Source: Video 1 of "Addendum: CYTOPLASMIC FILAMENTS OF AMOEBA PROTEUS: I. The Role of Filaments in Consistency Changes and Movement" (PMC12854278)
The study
The authors work on the carnivorous giant amoeba Amoeba proteus, grown in dilute buffer with living Tetrahymena as food. They prepare cytoplasmic extracts from chilled cells, film them under different conditions of temperature and ATP, and examine thin sections by electron microscopy, to study how cytoplasmic filaments relate to movement.

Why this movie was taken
It shows the intact, living organism, as an introduction to the later movies of cell-free extracts. One amoeba is on a glass microscope slide; no treatment is stated. It is a single greyscale view by phase contrast, with no fluorescent marker. It was recorded in 1968 on 16-mm film at 30 frames per second, digitised in 2015, and plays in real time; the stated length is 23 s, which probably includes the title card. Many frames in the file are repeats. There is no clock or scale bar, and the objective used for this sequence is not stated.

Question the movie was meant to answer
How do the outline and the contents of an intact amoeba on glass behave in real time?

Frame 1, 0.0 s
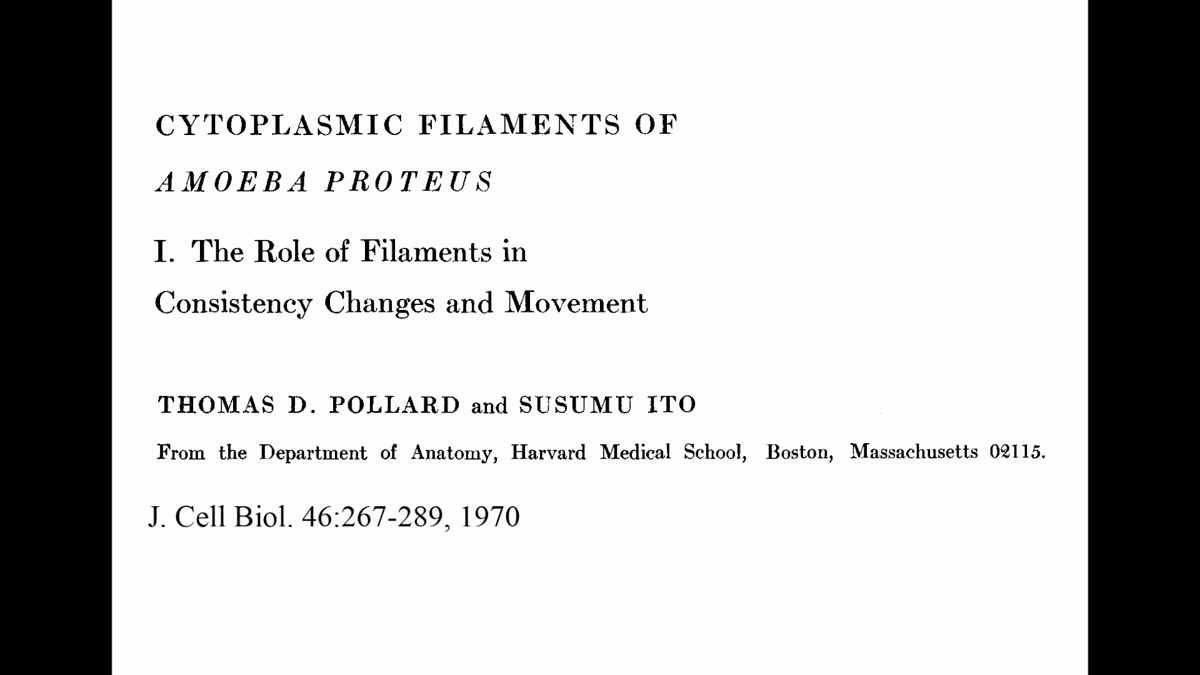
Amoeba proteus is a single giant cell that crawls by turning its own cytoplasm from fluid to gel and back. A flexible plasma membrane encloses a clear, organelle-poor hyaline layer. Beneath it, a stiffer cortical ectoplasm surrounds a fluid endoplasm that carries the nucleus, food vacuoles, crystals, mitochondria and a contractile vacuole. In other work on crawling amoebae, endoplasm streams into an advancing pseudopod, spreads beneath the tip and gels into a tube of ectoplasm, while ectoplasm at the rear liquefies and rejoins the stream. Actin filaments and myosin, powered by ATP and regulated by calcium, are now thought to supply both the stiffness and the contraction. Whether the force pushes from the rear or pulls from the front was long debated.

The study asks how cytoplasmic filaments contribute to these changes in consistency and to movement, mainly using cell-free extracts. This movie supplies the intact reference: unlabelled, so phase contrast can reveal streaming organelles and the cell outline but not individual filaments.

The amoeba's state is still unknown, because this frame holds only the 1970 paper's title card. Once the cell appears, the things to follow are where its edge advances or retracts, and which granules flow while others stay fixed.

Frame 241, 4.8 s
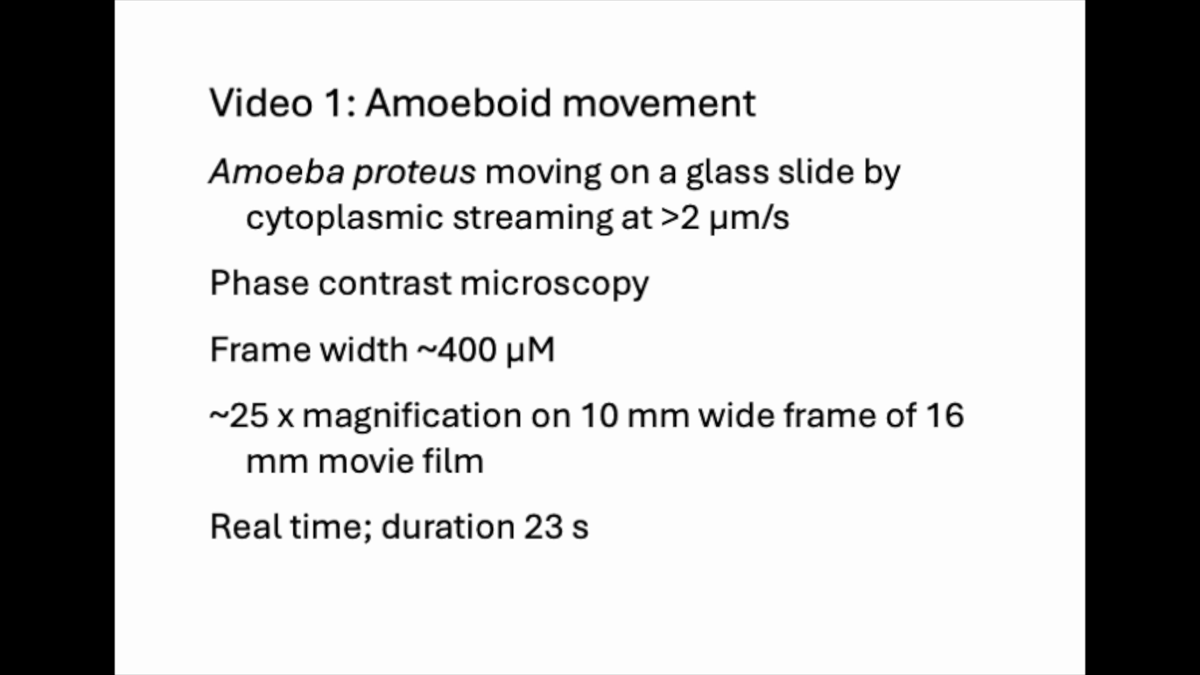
The amoeba is still out of view, so its behaviour cannot be judged yet; a caption card now supplies the scale that was missing. The authors state that the cell moves by cytoplasmic streaming at more than 2 µm/s, in real time, across a field about 400 µm wide (the card's "µM" must mean micrometres).

At 2 µm/s, endoplasm would carry an organelle about 10 µm in 5 s and nearly 50 µm in 23 s, roughly an eighth of the field. Micrometre-sized granules diffusing in cytoplasm would probably wander only a micrometre or two in that time, so sustained, shared motion of many granules would indicate bulk flow. Amoeba proteus is commonly several hundred micrometres long, so the field may hold only part of the cell, perhaps without both front and rear. The stated rate is the authors' figure, and granule speed need not equal the speed of the advancing edge.

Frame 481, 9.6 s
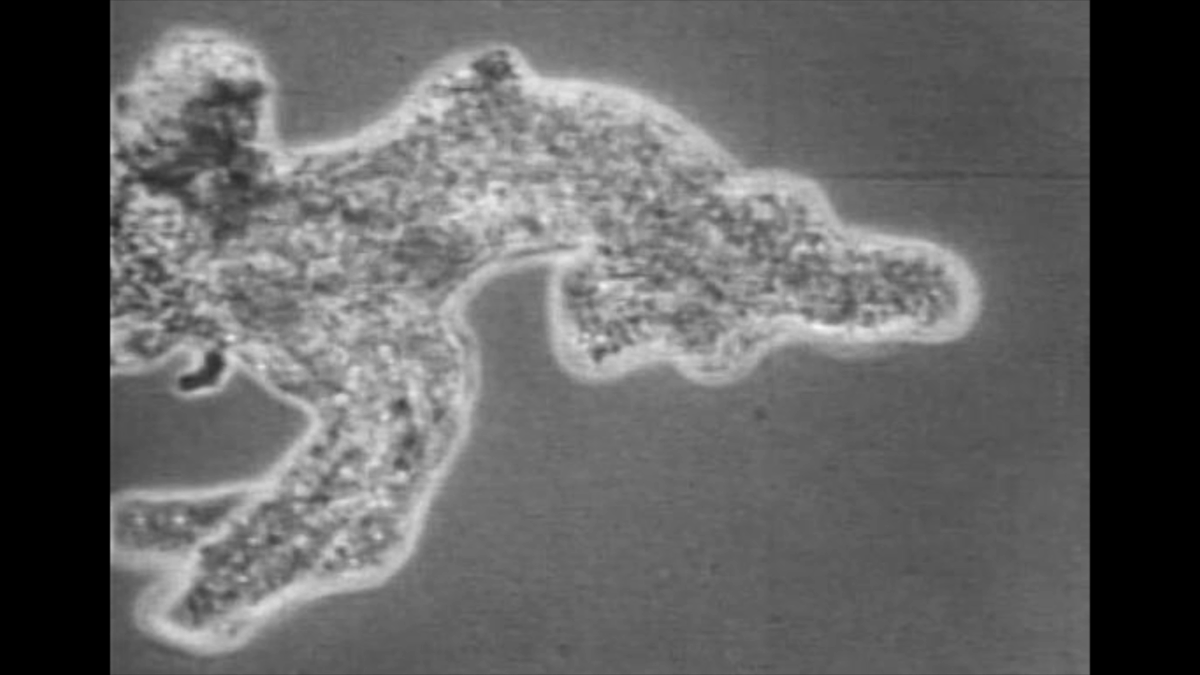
The amoeba is polypodial here: one cell has several pseudopods pointing in different directions, joined by a continuous granular body that runs out of the field. With no earlier view of the cell, its shape cannot yet tell us which arms are advancing.

The longest arm, extending roughly 200 µm from the branch point, ends in a smooth, rounded tip about 40 µm wide and bears short lobes on its flanks. That tip is probably a leading front, where endoplasm arrives and gels. The lobes could be new pseudopods starting or old ones being withdrawn. The opposite arm, bent back from the junction, could be either a competing front or a retracting arm that returns endoplasm to the body.

Organelles fill both arms almost to the membrane. Phase contrast adds a bright halo at the edge, so the rim cannot be read as hyaline-layer thickness. Granules look streaked along the bridge between the arms, which may reflect streaming, but only their displacement in later frames can show flow.

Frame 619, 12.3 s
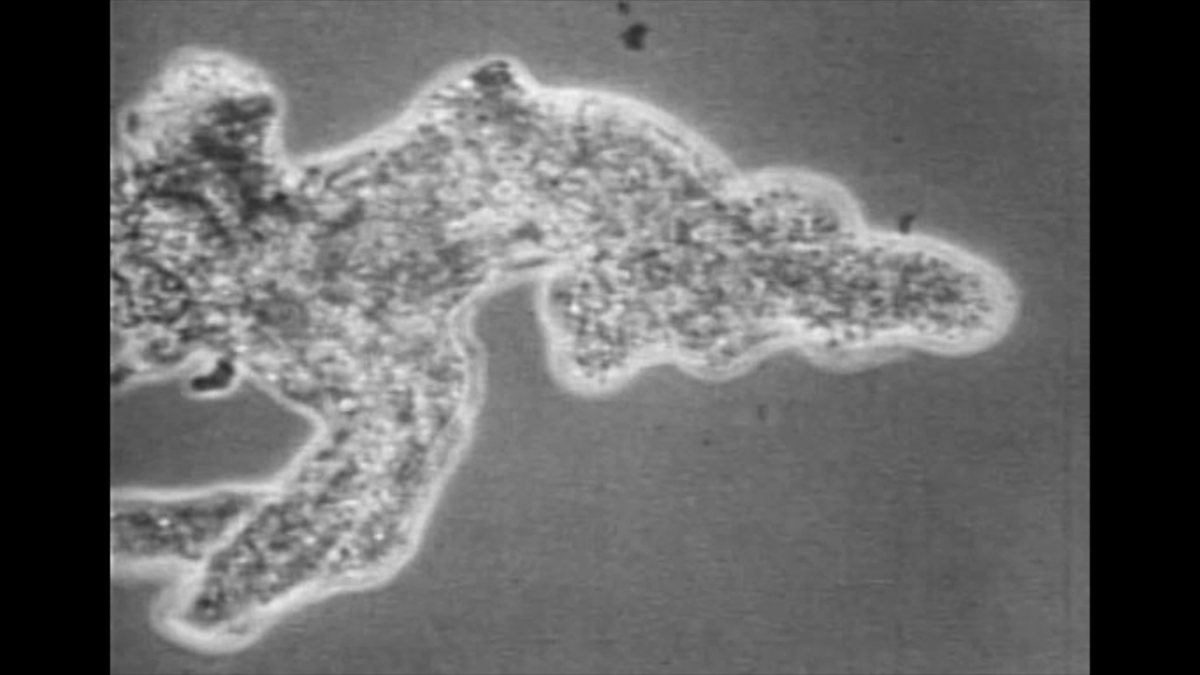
The amoeba is driving endoplasm into its longest arm while drawing in its rear, so that arm is the leading pseudopod. Its tip extends by about 15 µm in 2.7 s, or 5–6 µm/s, but the granules behind the tip stream several times faster, at roughly 20 µm/s at first and nearer 15 µm/s by the end. Other work reports a median streaming speed of 23 µm/s in undisturbed A. proteus [PMC12873120]. Endoplasm outrunning the tip is what we expect if arriving material spreads sideways and gels into the wall of the arm.

The rear knob is the clearest donor: it sinks by about 8 µm and its dark, coarse contents move into the body at roughly 10–15 µm/s. The end of the bent arm also draws in, by about 6 µm, but the arm itself shortens only about 3 µm and most of its granules hardly move, so it contributes less.

The lobes behind the tip are swelling rather than being withdrawn. On both flanks a pale, granule-poor crescent lies beneath the membrane, probably hyaline cytoplasm that pushes out before organelles follow. Granules along the upper margin barely move beside this stream, as gelled ectoplasm should. Rear shortening with front extension suits contraction-driven pressure, but front pulling could produce the same pattern.

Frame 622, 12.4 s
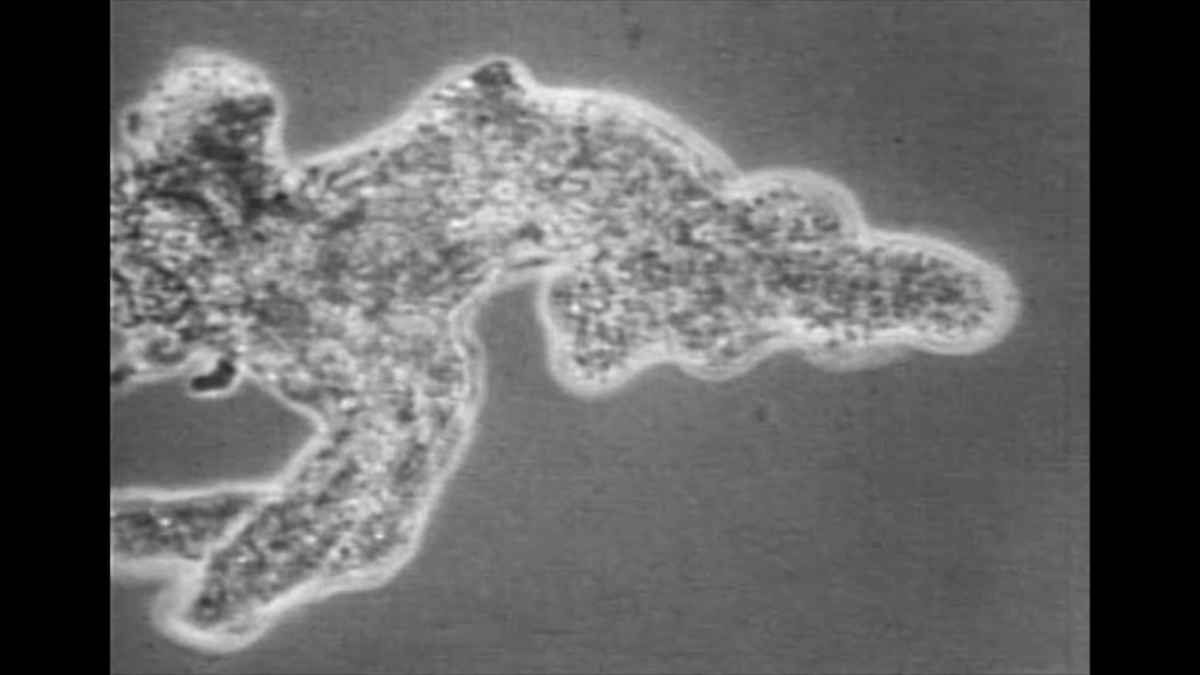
The amoeba did not visibly change over this interval, which is less than 0.1 s. At the 5–6 µm/s measured earlier, its leading tip should gain less than half a micrometre, too little to resolve reliably here. The tip, flank lobes and bent arm keep their outlines, so no bleb or abrupt retraction occurred. This is compatible with the smooth advance inferred before, but too brief to test it.

A ring-shaped organelle and a dark inclusion near the inner bend also stay within about a micrometre of their previous positions. That rules out a very fast local surge, but not ordinary streaming, and cannot show whether they sit in gelled ectoplasm or slow endoplasm. The fine granule texture changes most in the mid-body and least at the end of the bent arm. This is where a flowing core and a gelled arm would be expected, but over so short a time a small shift of focus could contribute, and the source of the force is no clearer.

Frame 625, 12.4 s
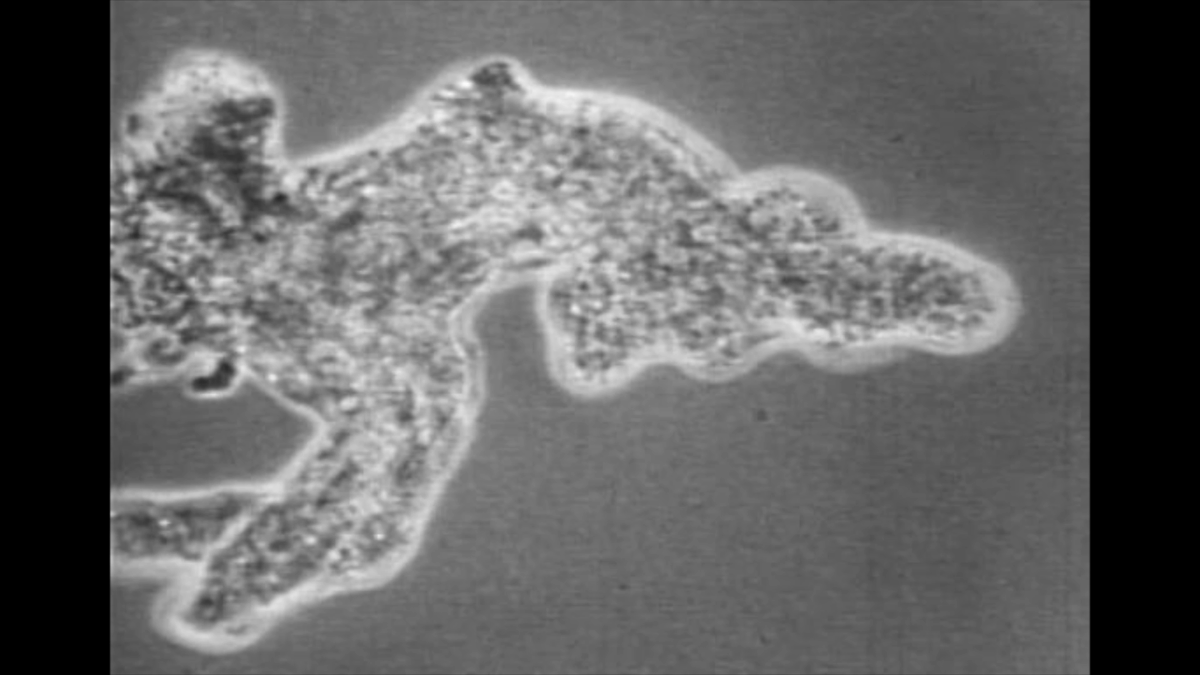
The amoeba did not visibly change over this interval, which is shorter than a tenth of a second. At the 5–6 µm/s measured earlier, its leading tip would gain at most about half a micrometre, and the tip, flank lobes and bent arm all keep their outlines. The cortex therefore shows no sudden failure or blebbing, but steady advance cannot be told from a brief pause.

The ring-shaped organelle and the dark inclusion near the inner bend again hold their places, as expected for either gelled ectoplasm or endoplasm moving at a few micrometres per second. Fine granule texture in the body and bent arm differs slightly, without a shared direction. Film grain and small focus changes could produce this as readily as flow, so it adds no support for streaming in the bent arm.

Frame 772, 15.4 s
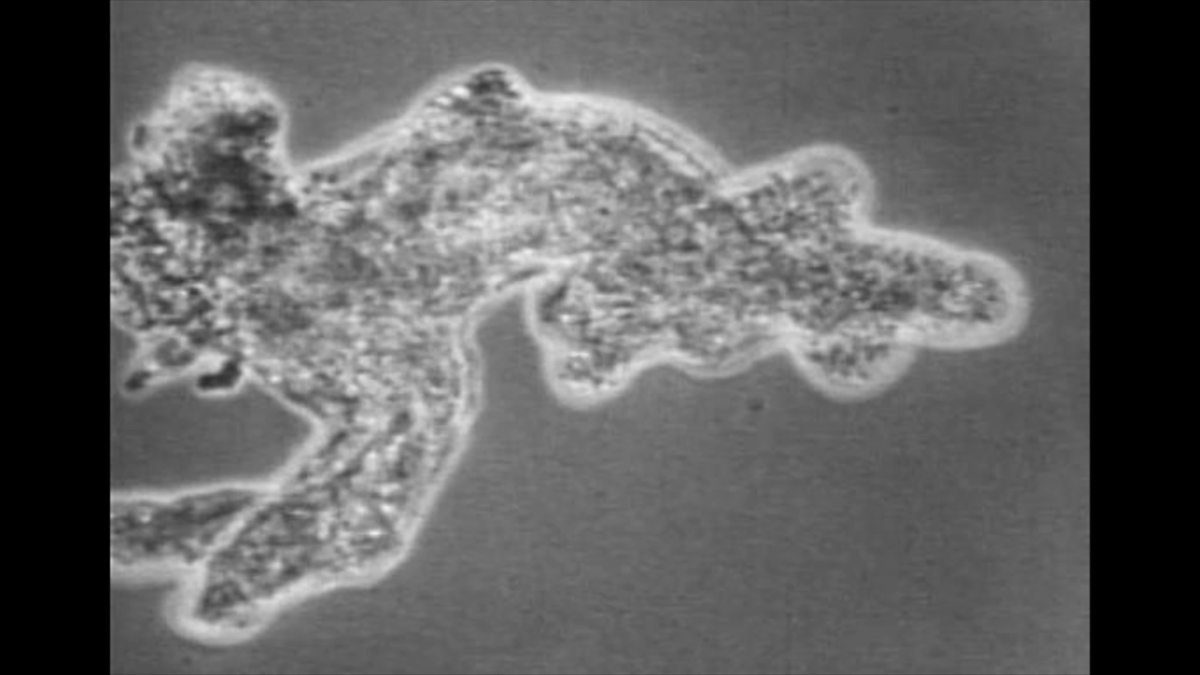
The amoeba is now diverting its forward flow into two side pseudopods just behind the leading tip. The stream in the leading arm fades from about 15 µm/s to a few micrometres per second, and granules near the tip then begin to creep backward. The tip itself gains about 5 µm by 14.6 s, then stalls and starts to slip back, so the earlier 5–6 µm/s was not a sustained rate. Meanwhile the forward shoulder pushes out by roughly 12 µm, and a lobe on the opposite flank grows about as far. On both flanks a pale, granule-free margin bulges first and organelles then fill it, supporting the earlier reading of the crescent as hyaline cytoplasm. Probably the cortex softened or detached from the membrane there, offering endoplasm an easier path than the stiffening tip.

The rear still supplies volume: the knob sinks by another 6–7 µm while its contents enter the body at 8–10 µm/s, and the bent arm shortens by about 5 µm. The granule patch on the upper margin shifts by only a few micrometres while the interior texture rearranges, consistent with gelled ectoplasm around moving endoplasm. Simultaneous fronts fit shared internal pressure, but local pulling at each front remains possible.

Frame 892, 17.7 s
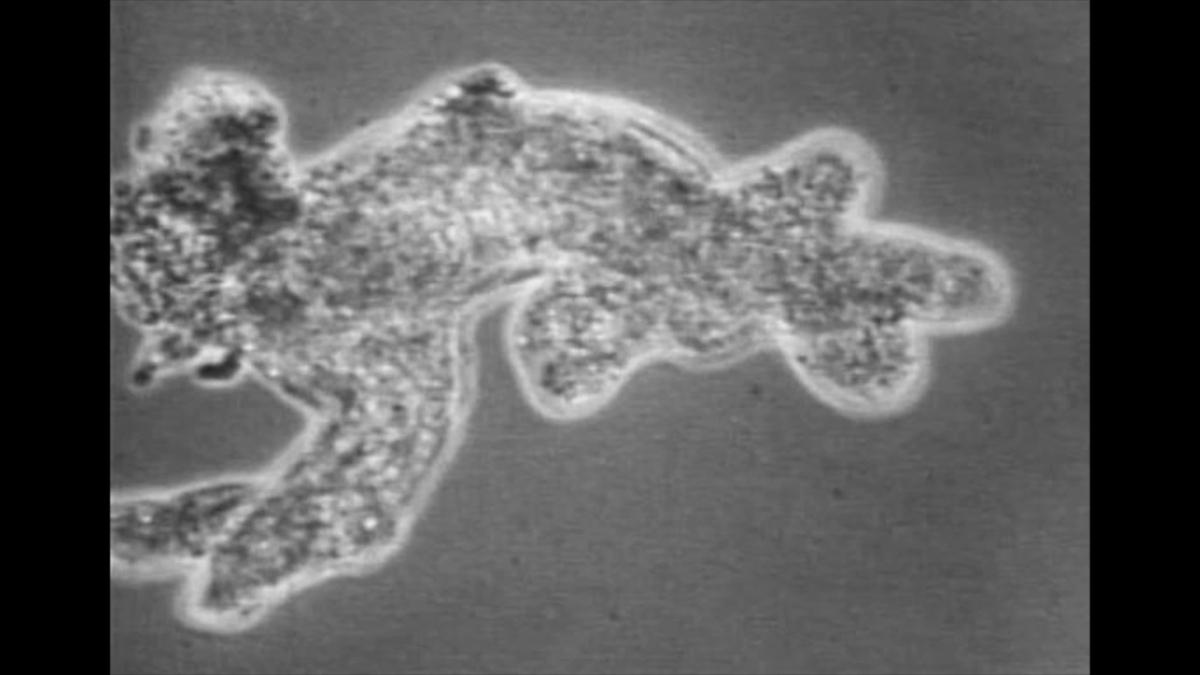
The amoeba has now reversed its former leading tip, while three side lobes around it keep growing. The tip draws back throughout, by about 5 µm in all, and narrows, so it is no longer the front. Granules inside it now run backward at about 5–8 µm/s, somewhat faster than its outline retreats, which shows that the arm is emptying rather than merely pausing. The two lobes just behind it each swell outward by about 7 µm, and the lobe beside the inner bend expands about 10 µm rearward. Organelles fill all three.

The returning cytoplasm probably feeds these neighbours, along with volume from the rear knob and from the bent arm, which shortens by about another 4 µm. A stiffened or contracting tip cortex beside softer side cortex would explain this, because shared pressure drives endoplasm toward the weakest wall. Lobes growing in several directions make pulling by the old tip unlikely as the present driver, though local pulling in each lobe is still possible. The granule patch on the upper margin again nearly stays put, as expected for gelled ectoplasm.

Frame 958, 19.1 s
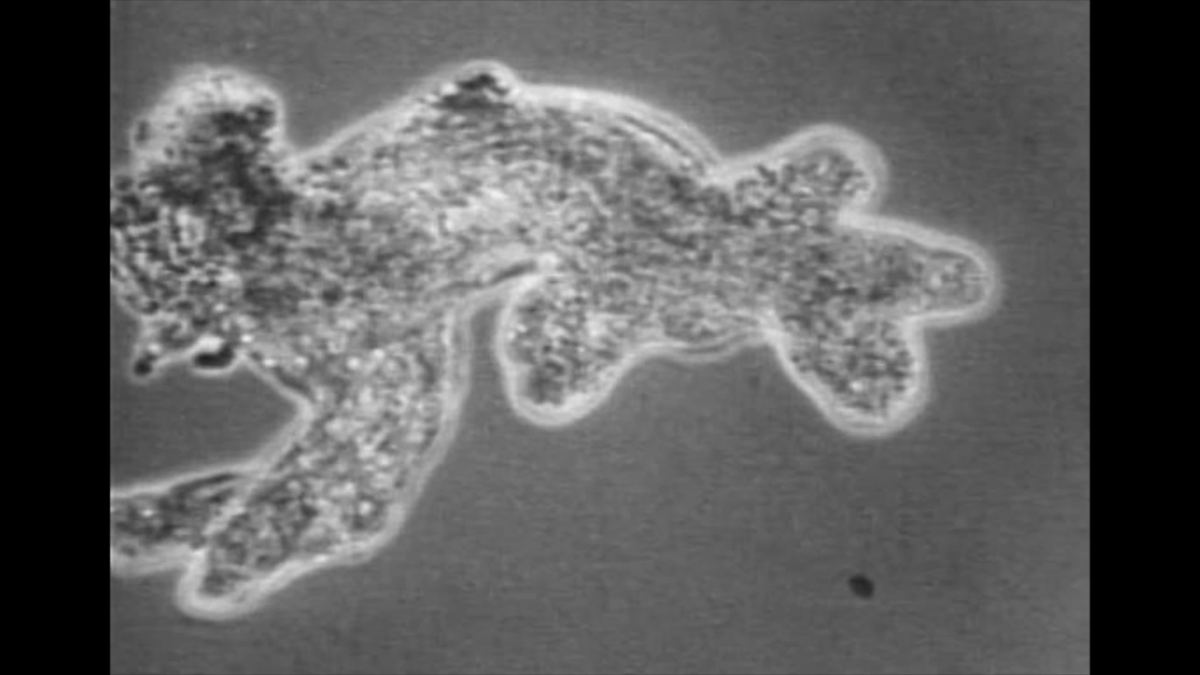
The amoeba is now concentrating its outflow in one lobe: competition among the side pseudopods is beginning to settle. The lobe behind the old tip, on the inner-bend side, lengthens steadily by about 8 µm in 1.4 s, near 6 µm/s, and its organelles move forward at about the same pace. Its opposite partner gains only a micrometre or so, and the inner-bend lobe advances only about 2 µm. The old tip retracts by another 6 µm, faster than before, and probably feeds the growing neighbour.

The rear of the cell has started to move as a unit. The bent arm's end, its bend, its junction with the body and a bright granule inside it all shift by 5–6 µm in the same direction, away from the side where the lobes are growing, while the arm shortens by less than 1 µm. The far margin of the body moves only 1–2 µm, so the arm is being hauled toward the body, which shortens across its width. That fits contraction of gelled cortex near the arm's base, pressing contents toward the new lobe. A cell that is loosely attached and pushed back by its own growing lobe could add to the shift. Active pulling within the lobe is not excluded.

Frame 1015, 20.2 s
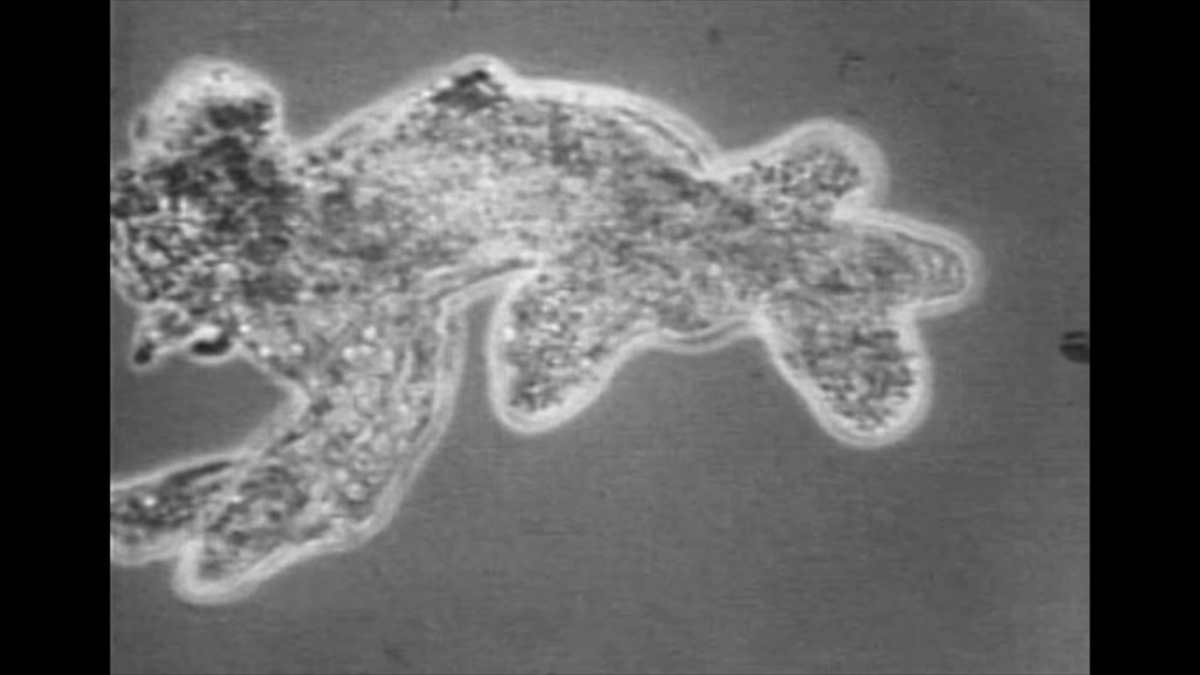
The amoeba is still emptying its old tip, but its outflow is now shared by two lobes on the inner-bend side. Both advance by about 4–5 µm over the glass in 1.1 s, and they lengthen by roughly 6–8 µm relative to the margin behind them, because that margin is retreating. The opposite shoulder stalls. The inner-bend lobe has therefore resumed growth, so my reading that outflow was concentrating in one lobe was premature.

The old tip withdraws steadily by about 7 µm. It now holds few coarse organelles, and curved lines beneath its cap may be membrane or cortex folding as volume leaves.

The cell is also shifting bodily: the bent arm and its base move another 6 µm away from the growing lobes, but the far margin only about 2 µm. Small specks in the medium move much less, so this is movement of the cell rather than of the film. The arm itself shortens by only about 1 µm. Near its junction, a bright granule travels about 8 µm into the body while a neighbouring row moves 3–5 µm with the cortex. The difference, about 4 µm, is the sign of fluid endoplasm slipping past more gelled cytoplasm. Organelles enter the lobe behind the old tip at about 13 µm/s, faster than it grows. The flow alone cannot distinguish pushing from local pulling.

